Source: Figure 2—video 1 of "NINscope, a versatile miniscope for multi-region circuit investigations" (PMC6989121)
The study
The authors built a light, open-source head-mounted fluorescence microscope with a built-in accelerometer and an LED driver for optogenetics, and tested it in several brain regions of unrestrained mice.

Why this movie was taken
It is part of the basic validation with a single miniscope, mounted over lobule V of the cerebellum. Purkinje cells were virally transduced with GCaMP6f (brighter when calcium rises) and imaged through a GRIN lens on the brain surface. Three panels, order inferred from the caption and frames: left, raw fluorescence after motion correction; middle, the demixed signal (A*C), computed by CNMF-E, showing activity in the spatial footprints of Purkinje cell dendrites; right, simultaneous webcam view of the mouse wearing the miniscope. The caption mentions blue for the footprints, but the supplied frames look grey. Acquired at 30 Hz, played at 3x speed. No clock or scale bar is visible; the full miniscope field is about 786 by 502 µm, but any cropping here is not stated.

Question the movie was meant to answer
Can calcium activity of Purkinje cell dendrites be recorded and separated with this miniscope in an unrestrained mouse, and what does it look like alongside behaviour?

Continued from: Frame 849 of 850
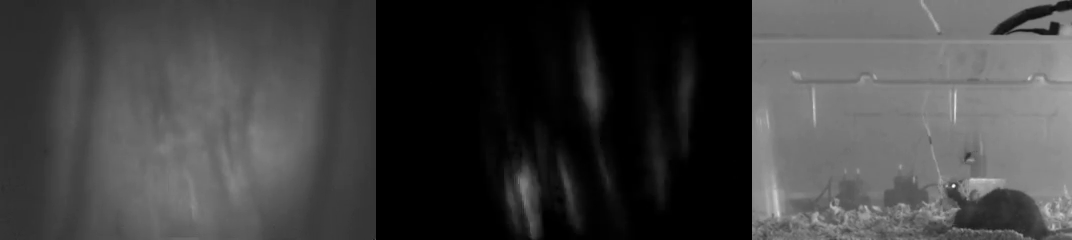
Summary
Purkinje cells integrate weak parallel fibre inputs with one powerful climbing fibre from the inferior olive. In other work, each climbing fibre event opens dendritic calcium channels, which GCaMP6f reports. Times are frame numbers, because the export rate needed for seconds is not given.

Several trees carried unequal signal at frame 1, and one dominated by 107 after being lit for more than ten frames. Grouped and sparse activity alternated by 213, and the lateral tree led as the mouse crossed the cage by 319. From about 367 to 535 nearly all trees were more active, at roughly 1.7 times the earlier average and 2.6 times the later one. Within that period wide responses came with the mouse in place (377, 399), walking (389), half upright (427), low (447, 453, 475, 499) and fully upright (469, 509). Activity then fell, almost vanishing while the mouse stood against the wall (557). Smaller group responses continued with the mouse low (637, 743), and one wide response came when it was almost still (815). Flexible olivary groups probably drove these events. Strong transients lost about half their signal within two frames, so calcium clearance and GCaMP6f decay separate most of them.

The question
Largely yes for recording; only partly for proving separation. Individual strips brighten and dim while vessel shadows stay in place, and local raw fluorescence follows the demixed signal in most trees. Changing partners support separation (405, 457, 531, 849). However, the demixed panel is a model of the same raw data, without independent proof that each strip is one cell. The broad patch at 475 and the ragged footprint (437, 811) suggest imperfect separation.

Alongside behaviour, activity is sparse, grouped or staggered during walking, turning, rearing and crouching. No visible action consistently predicts it, and visible movement does not rise with activity. The mouse is sometimes out of view. The movie shows neither climbing fibre spikes nor accelerometer data.

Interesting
1. Groups re-form with different partners (405, 427, 531, 849). Trees start together more often than shifted copies of their own traces would, and shared activity is strongest between near neighbours, as in head-fixed mice (PMC3411825). Olivary coupling may assemble these groups, but leftover overlap between footprints would also raise neighbour correlation. Test by calculating pairwise synchrony across sessions, mapping zebrin bands afterwards, and altering olivary gap junctions.

2. Some trees brighten while others fade (427, 457, 515, 637). Volleys may be staggered, or CNMF-E may exchange signal between overlapping footprints. Confidence in a biological delay is moderate. Test with faster two-photon imaging of sparsely labelled dendrites, paired with complex spike recordings.

3. The busy period from 367 to 535 contains walking, turning and several rears, but later walking and standing bring much less activity. Resting raw fluorescence stays high afterwards, so bleaching is an unlikely cause. A slower state, such as arousal or exploration, could raise climbing fibre rate and synchrony, but this is one episode and confidence is low. Test by aligning events to accelerometer, pose and pupil data over long sessions, against shuffled times, then perturbing vestibular input to isolate posture.

